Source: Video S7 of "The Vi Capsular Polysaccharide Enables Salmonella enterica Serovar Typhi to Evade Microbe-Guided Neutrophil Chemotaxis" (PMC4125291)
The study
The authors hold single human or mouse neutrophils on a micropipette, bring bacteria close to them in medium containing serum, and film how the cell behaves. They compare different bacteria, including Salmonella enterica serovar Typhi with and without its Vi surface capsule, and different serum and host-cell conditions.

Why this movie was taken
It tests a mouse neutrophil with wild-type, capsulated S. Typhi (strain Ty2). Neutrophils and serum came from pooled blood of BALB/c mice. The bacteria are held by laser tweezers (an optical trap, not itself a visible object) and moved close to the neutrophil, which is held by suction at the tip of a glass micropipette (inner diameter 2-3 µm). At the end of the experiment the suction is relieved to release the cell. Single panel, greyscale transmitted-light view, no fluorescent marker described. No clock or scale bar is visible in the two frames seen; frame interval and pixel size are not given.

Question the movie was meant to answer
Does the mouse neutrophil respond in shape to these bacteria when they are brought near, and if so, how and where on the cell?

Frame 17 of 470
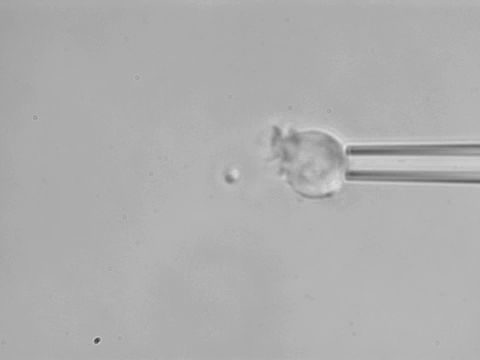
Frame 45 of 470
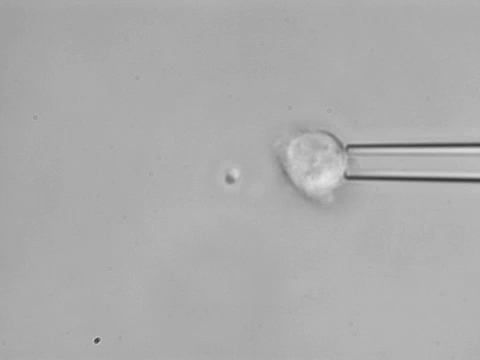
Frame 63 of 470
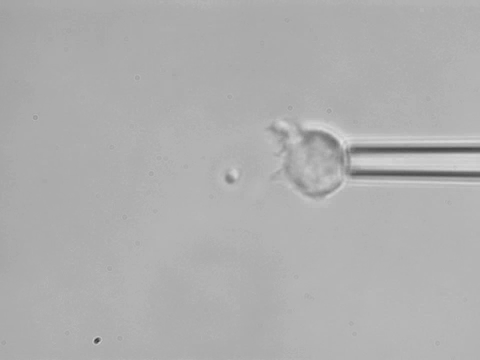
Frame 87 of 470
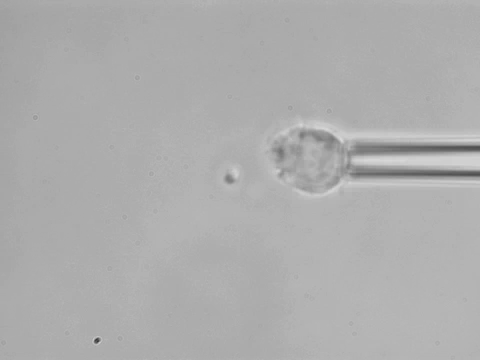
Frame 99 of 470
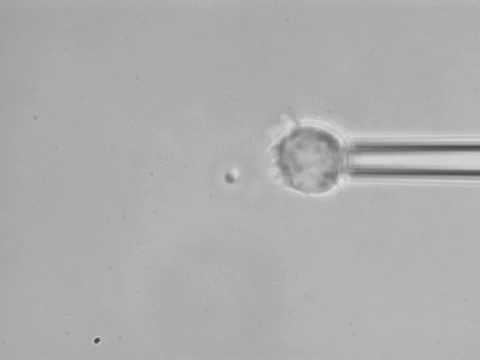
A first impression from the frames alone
Vigorous protrusion that does not follow the bacterium around the cell. Seen: the bacterium is held opposite the free end (17-135), beside one shoulder near the pipette (158-255), on the opposite flank (269-349), then opposite the free end again (362-376). The largest fronts keep forming on the free side. The nearest cortex is smooth at 215-241 and 349, although other parts of the same cell are protruding. The cell is therefore not quiescent: its actin machinery works but is not clearly steered. Known: held human neutrophils aim a pseudopod at a yeast particle, and Vi limits complement deposition. Inference: the missing element is a directional cue or its reading, rather than the ability to move. This separates 'no gradient' from 'no motility', which a round, quiet cell cannot do.

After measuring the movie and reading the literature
Restless neutrophil is not clearly steered by bacterium
In one film of one mouse neutrophil, the held cell put out small protrusions before, during and after a trapped typhoid bacterium was near, and their direction did not measurably follow the bacterium in the two moves to a flank, although this test was too weak to rule out faint steering.

One mouse neutrophil is held on a pipette while trapped, capsulated S. Typhi is placed opposite its free pole, then above, below, and opposite again. The first reader said that it protrudes vigorously but does not follow the bacterium. Evidence comes from one cell and two moves to a flank.

The tests needed to settle this are mostly weak or missing. The lag test is null (p=0.26 texture, 0.37 area), but the uncapsulated movie S8, used as positive control, reaches only p=0.068. No movie opened shows a held cell left without bacteria, and S7 has no replicate.

The restlessness is well seen. The cell is spiky while free in frame 1, ruffles in 2-12 with the bacterium far away, and continues after it is gone. The activity therefore did not begin with the nearby bacterium.

Mean protrusion direction stays within 14 degrees of the free pole while the bacterium moves between -118 and +117 degrees. The pipette, and an analysis window that leaves it out, both favour that pole.

Several measurements go against the reading. Both contrasts at zero lag have the sign of following. The flank facing the bacterium leads in 160-169 and clearly in 260-289. In the second case the bleb was present before the bacterium reached its lower station. In 170-199 the two flanks are equally active, and in 220-239 and 330-349 about equally quiet. Smooth near cortex is thus true of the named frames, not of the whole movie.

Among five other movies, only S8 shows a comparably restless cell, and its bacteria lack capsule, so restlessness is not specific to capsulated targets. The human wild-type movie S3 also does not follow (p=0.80), with little protrusion to judge. The S12 cell aims pseudopods at an uncapsulated aggregate; the C5aR-null and C3-null cells stay mostly round until contact.

What is seen is an active cell with no measurable steering. That a C5a gradient is missing is inferred, and the role of Vi is not isolated: S7 presents mostly one or two objects, while S8 ends with a cluster. A later paper on these experiments says that individual trapped bacteria were not recognised without contact and that recognition needed a cluster (PMC5445147).

The source reports no chemotaxis here and prints stills of this movie in Fig. S3A with off-target spikes. What remains new is small: in this one cell the machinery was already running. Matched target numbers, replicate cells and bacterium-free held cells would decide whether steering alone is lost.

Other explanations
1. Weak or delayed guidance hidden by spontaneous activity, 25%. For: lag-0 sign, facing flank leads in 160-169 and 260-289. Against: flanks equal in 170-199, the lower bleb precedes the bacterium's arrival, p=0.26-0.37.
2. Focus or halo artefact as the whole account of the quiet near side, 5%. For: frequent refocusing; false bands in the outline kymograph at 140-150 and 225-241. Against: spikes and smooth arcs are plain in crops. The focus-matched test did not separate frames, so focus is not excluded.
3. Faulty gradient reading or locked polarity, not absence of gradient, 5%. For: steady free-pole bias. Against: fronts shift between flanks. Not testable: this cell was never given a known gradient.
Contributor, not exclusive: pipette geometry and the analysis window both favour the free pole.

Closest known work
Nearest: PMC4125291 (source; passages and figures opened). Same: no chemotaxis of mouse neutrophils to capsulated S. Typhi. Differs: undirected protrusion not discussed in passages read.
PMC5445147 (opened, passages): pipette-held, initially quiescent human neutrophils, target moved to different sides to check specificity; single bacteria predicted, and in a few cases seen, not to be recognised without contact. Differs: human, quiescent.
PMC4466529 (opened; search for random, undirected, spontaneous gave no match): human neutrophils and Coccidioides.
PMC2729408, PMC7725310, PMC8635958 (abstracts only): shallow gradients bias pseudopod direction without starting them; starts are random; cells move randomly without cues.
Left as new: only the description, in one cell, that protrusion was already running and not measurably steered.

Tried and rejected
Outline-radius kymograph: dropped because refocusing made false bands. S8 as positive control for up-down area: swings are larger (SD 0.45 v 0.11), contrast 0.49 at lag index 90 (about 180 frames), p=0.068; S8 often points away from the bacteria, so the metric finds motion but only marginally finds guidance, and the null in S7 is weak. S3: contrast -0.011 to -0.045, p=0.80, but its outline has a constant offset (median -0.13). Focus split uninformative, nearly all frames in one bin. S9, S12, S13 judged by eye only because of the second pipette.

